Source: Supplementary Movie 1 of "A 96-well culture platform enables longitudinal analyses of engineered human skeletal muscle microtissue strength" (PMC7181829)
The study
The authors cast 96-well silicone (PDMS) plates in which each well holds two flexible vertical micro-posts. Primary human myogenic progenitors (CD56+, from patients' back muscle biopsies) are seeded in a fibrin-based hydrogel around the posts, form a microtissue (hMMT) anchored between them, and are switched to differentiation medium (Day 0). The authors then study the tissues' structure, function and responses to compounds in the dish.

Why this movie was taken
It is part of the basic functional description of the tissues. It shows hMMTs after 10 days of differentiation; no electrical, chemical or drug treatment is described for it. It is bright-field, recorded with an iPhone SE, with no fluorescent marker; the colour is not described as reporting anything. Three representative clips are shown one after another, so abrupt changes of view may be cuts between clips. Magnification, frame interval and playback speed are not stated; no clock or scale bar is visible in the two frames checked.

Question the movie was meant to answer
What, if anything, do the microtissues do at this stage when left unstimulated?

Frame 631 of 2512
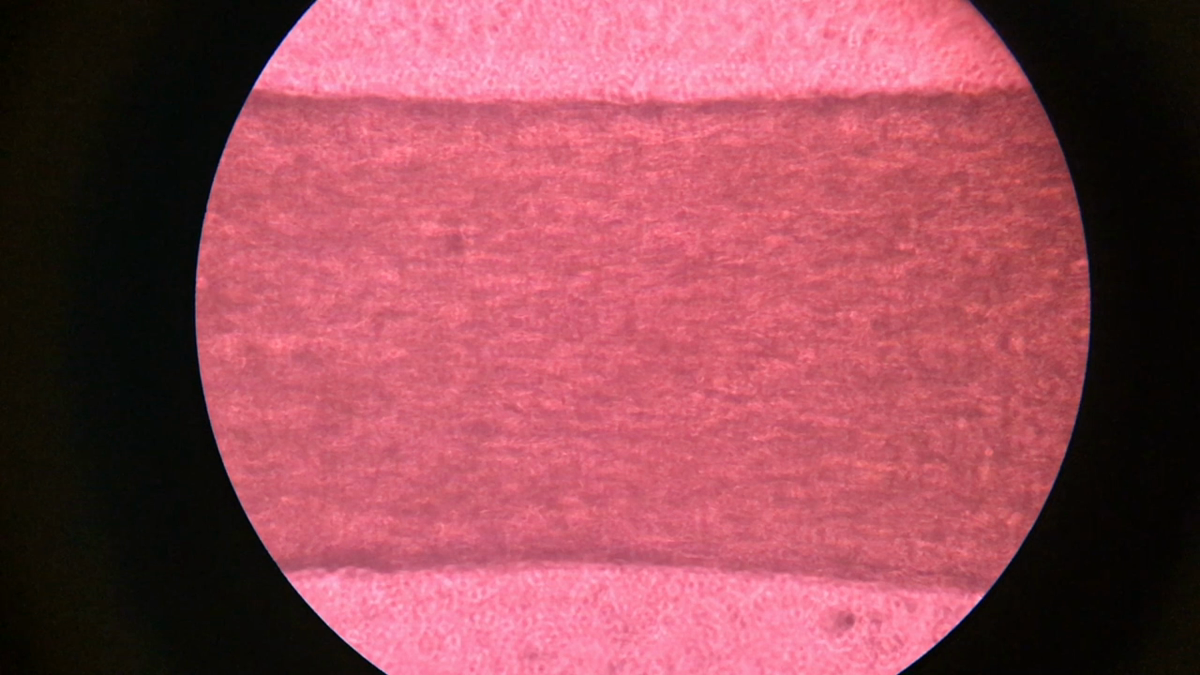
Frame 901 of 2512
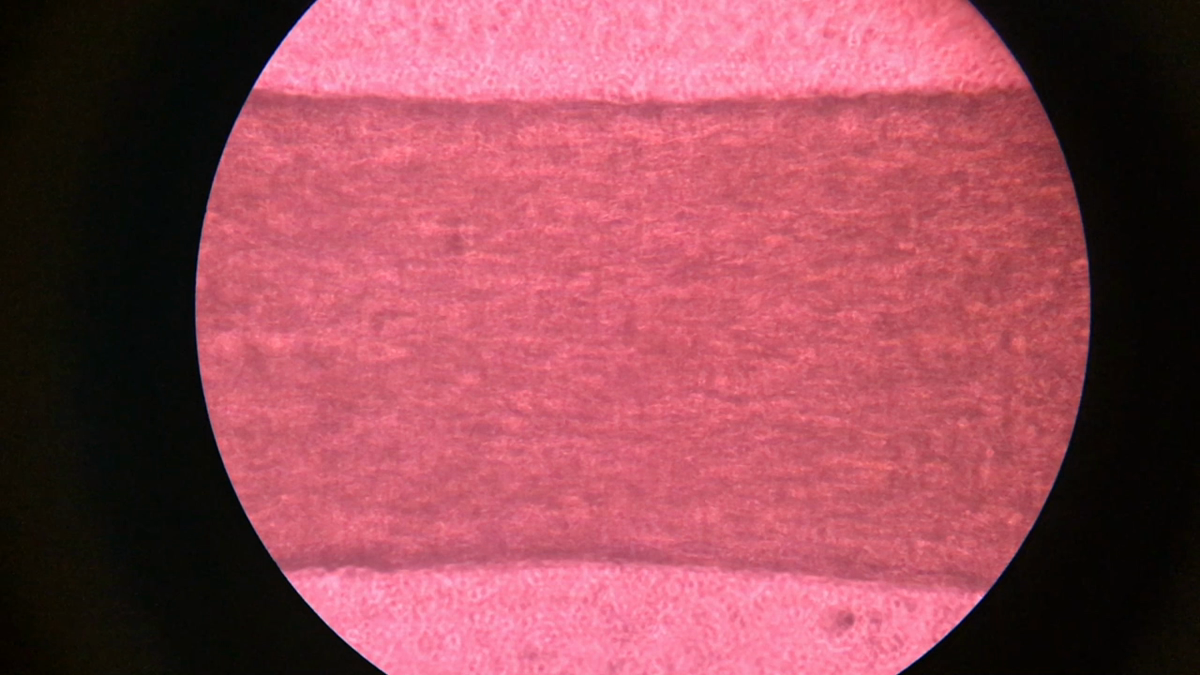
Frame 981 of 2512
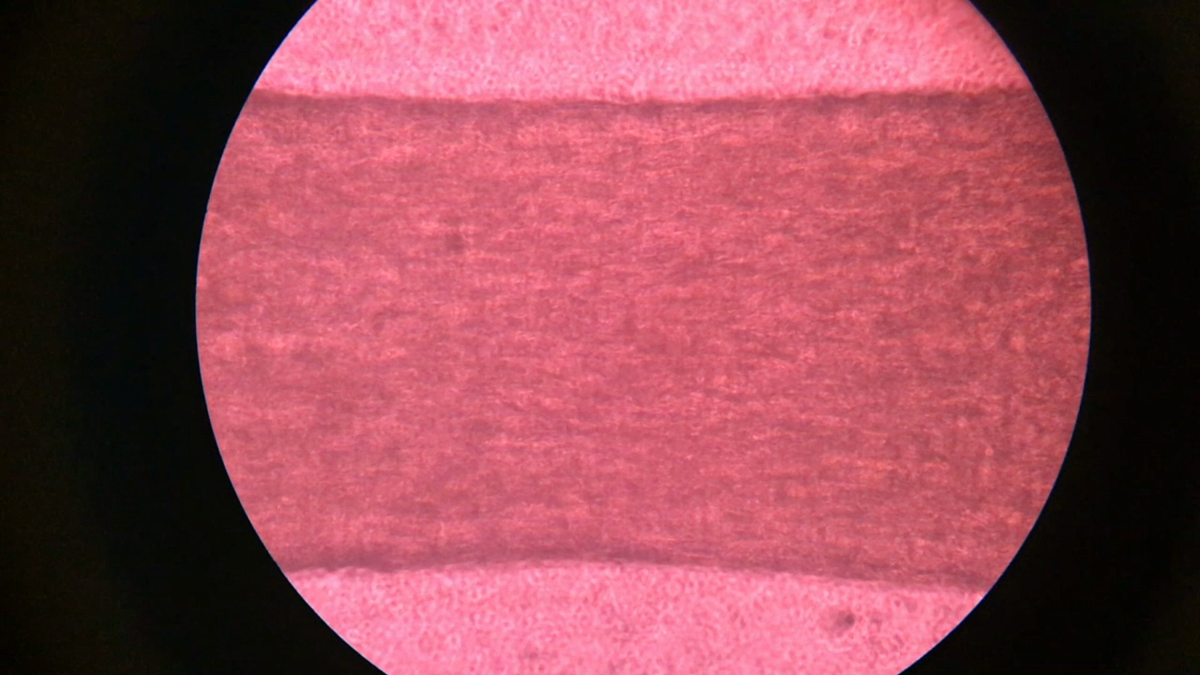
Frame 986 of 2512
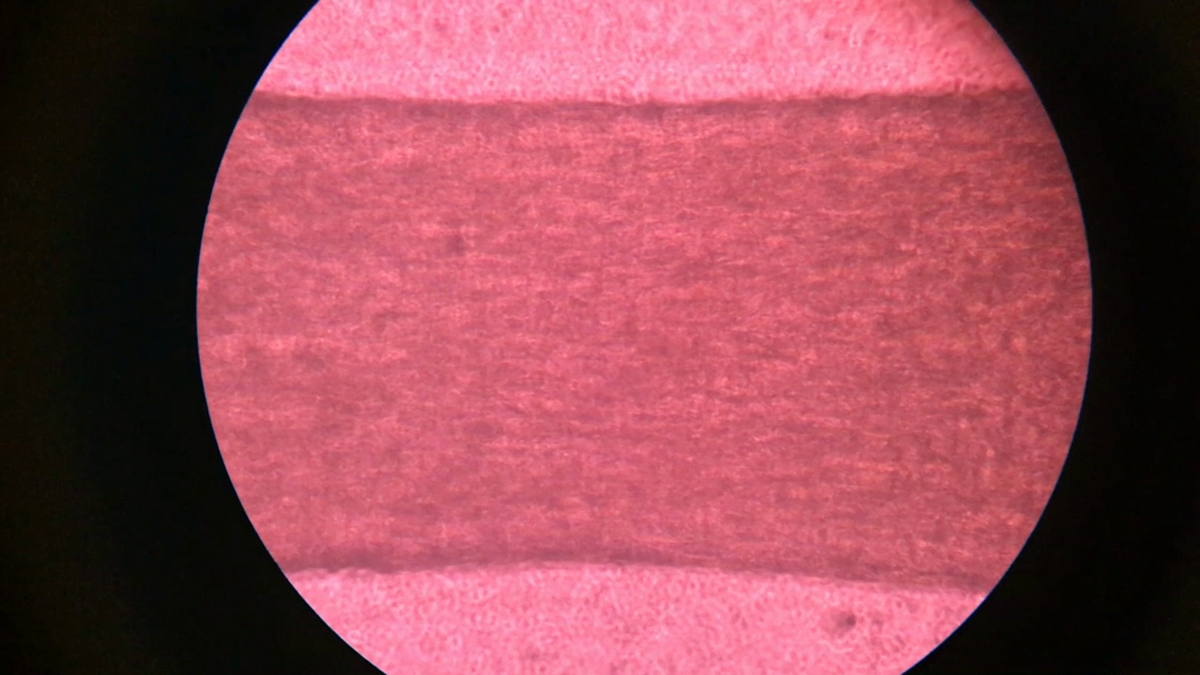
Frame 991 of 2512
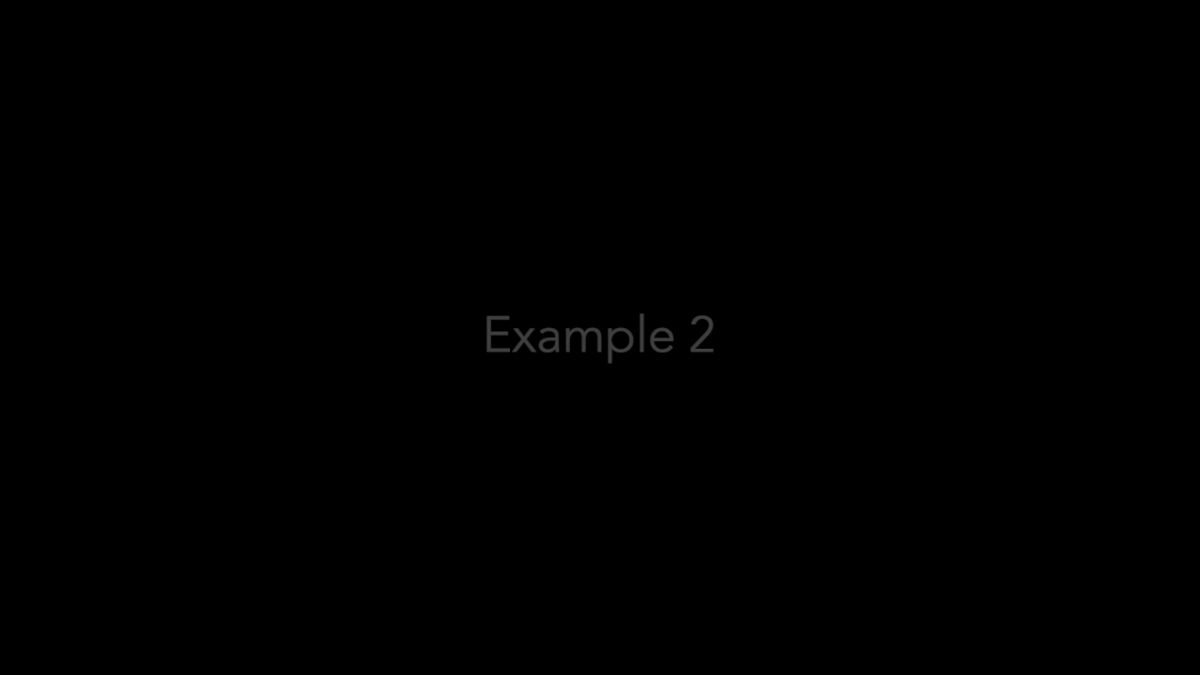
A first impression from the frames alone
The leading rhythm quickens within every clip, with different time courses. The dominant group speeds up in all three clips. In the first it settles near 35 frames. In the second it holds near 60–70 frames for several beats, then shortens steadily after about frame 1521 to near 25. In the third it drifts unevenly from about 60 to 35–40. A repeated rise within each recording suggests that starting to record (light, handling, leaving the incubator) may excite the myotubes, or that bursts warm up after a pause. The second clip's late acceleration without a plateau fits positive feedback, for example slow build-up of calcium or of potassium outside the cells; this is inference.

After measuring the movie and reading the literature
Some self-beating muscle groups quicken, neighbours do not
In three 21-second clips of lab-grown human muscle beating on its own, four of nine tracked groups (at least one per clip) sped up by about 1.3 to 2 times while the others in the same views showed no clear speeding up; the cause is untested and chance drift is not excluded.

The cause of this quickening could not be tested: there is no longer recording, no light toggling, no voltage or calcium in the same tissue. Against a strict null in which rates wander without direction, the evidence is moderate. Clip 1 gives p 0.01–0.03, clip 2 bottom edge 0.027, clip 2 mid-left 0.053, clip 3 only 0.25. Combined over three clips it is 0.004–0.016, but 0.045–0.096 if clip 2 is represented by its non-quickening left group.

What is seen is that day-10 human muscle strips, left unstimulated, hold several groups of myotubes beating on their own clocks. Of nine groups followed, four quicken, at least one in each of three clips. Clip 1's main group goes from 57 to 33 frames between beats. A displacement step during its refocus supports a beat in the gap. Clip 2's mid-left group is silent until frame 1254, holds 60–70 frames for four intervals, then falls to about 30. Clip 2's bottom edge, absent from the first reader's account, shortens from 45 to about 25 over 20 intervals. Clip 3's main group goes from 58 to about 40. Movie S2's 0.5 Hz pacing gives 30 frames/s; that Movie 1 also runs in real time is inferred.

Five groups do not clearly quicken: clip 3 lower-left stays at 28 frames, clip 2 top drifts from about 60 to 68 without established slowing, clip 2 left is irregular, and two in clip 1 are ambiguous, since peaks and onsets disagree. The first reader's clip-2 'leading' group is not the largest mover there. A per-block chirp fit agrees that groups in one field differ. This disfavours a playback ramp or a uniform effect of light or warming. A trigger acting only on sensitive groups remains possible. The claim of late acceleration without plateau fails: final intervals are 32, 32, 30, and curve fits do not discriminate.

My preferred inference, at about 40%, is that each group warms up within its own bout. Chance wandering with selection is close behind at about 35%. The paper reports only that spontaneous contractions occur; the figures and legends opened plot stimulated responses or structure. The nearest paper opened records spontaneous firing and bursts in rat myotubes. What is left as new is the beat-by-beat comparison of groups within one human strip. Minutes-long recordings with dark intervals would decide.

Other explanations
1. Wandering rates plus selection of clips and groups, about 35%. For: random-walk p only 0.01–0.25 per group, 4 of 9 groups, three chosen clips; combined p rises to 0.045–0.096 if clip 2 is represented by its left group. Against: no group shows an established slowing; clip 2 bottom shortens almost without reversal.
2. Trigger at start of filming (light, warming, handling), about 20%. A uniform trigger is disfavoured: clip 3 lower-left is flat and clip 2 top does not quicken in the same fields. A trigger acting only on sensitive groups remains open; clip starts may be edits.
3. Playback, sampling or focus artefact, about 2%. A speed ramp would change all groups alike; the paced movie gives 60-frame intervals; shortest period is about 5 samples; quickening continues after the refocus and occurs in clips without one.
4. Late clip-2 mid-left beats being drag from the bottom edge, about 3%: late correlation 0.11.
5. 'Late acceleration without a plateau, hence positive feedback' is not supported as worded: last intervals 32, 32, 30, and exponential and linear fits are equal for this group. Feedback as such is untested.

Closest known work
Nearest opened: PMC5095645 (passages): cultured rat myotubes fire spontaneously, with concomitant bursts in most cultures, and depolarisation raises the frequency of subthreshold potentials. Same: spontaneous myotube activity in neuron-free culture. Different: rat, 2D, electrical. Left as new: beat-by-beat interval courses of several groups within one human 3D strip, some quickening beside others that do not.
PMC7411013 (opened, passages): C2C12 tissues contract spontaneously after about 10 days; authors 'did not perform a stringent analysis'. No rates in the passages read.
PMC4273590 (opened, passages): fibrillation of denervated fibres from sodium-channel firing; riluzole said to reduce rare spontaneous myotube contractions. No within-bout course in the passages read.
PMC12204556 (abstract only): 810 nm light raises myotube calcium within 10 minutes; different light and time scale.
From memory, not opened: older work on denervated fibres in organ culture describes bouts of fibrillation with changing rate; this could make the warm-up already known.

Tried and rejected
Whole-field frame difference gave no clear beat trend. ICA gave mixed components and only guided region choice. Half-clip spectral map: no block passed its numeric filter; maps also only guided choice. Calcium Movie S6: held frames. Rest periods of S2 and S3: uninterpretable. Exponential versus linear fits do not discriminate. 'Strongest group quickens in every clip', in my first draft, is withdrawn for clip 2. 'Top edge slows' is withdrawn as established.

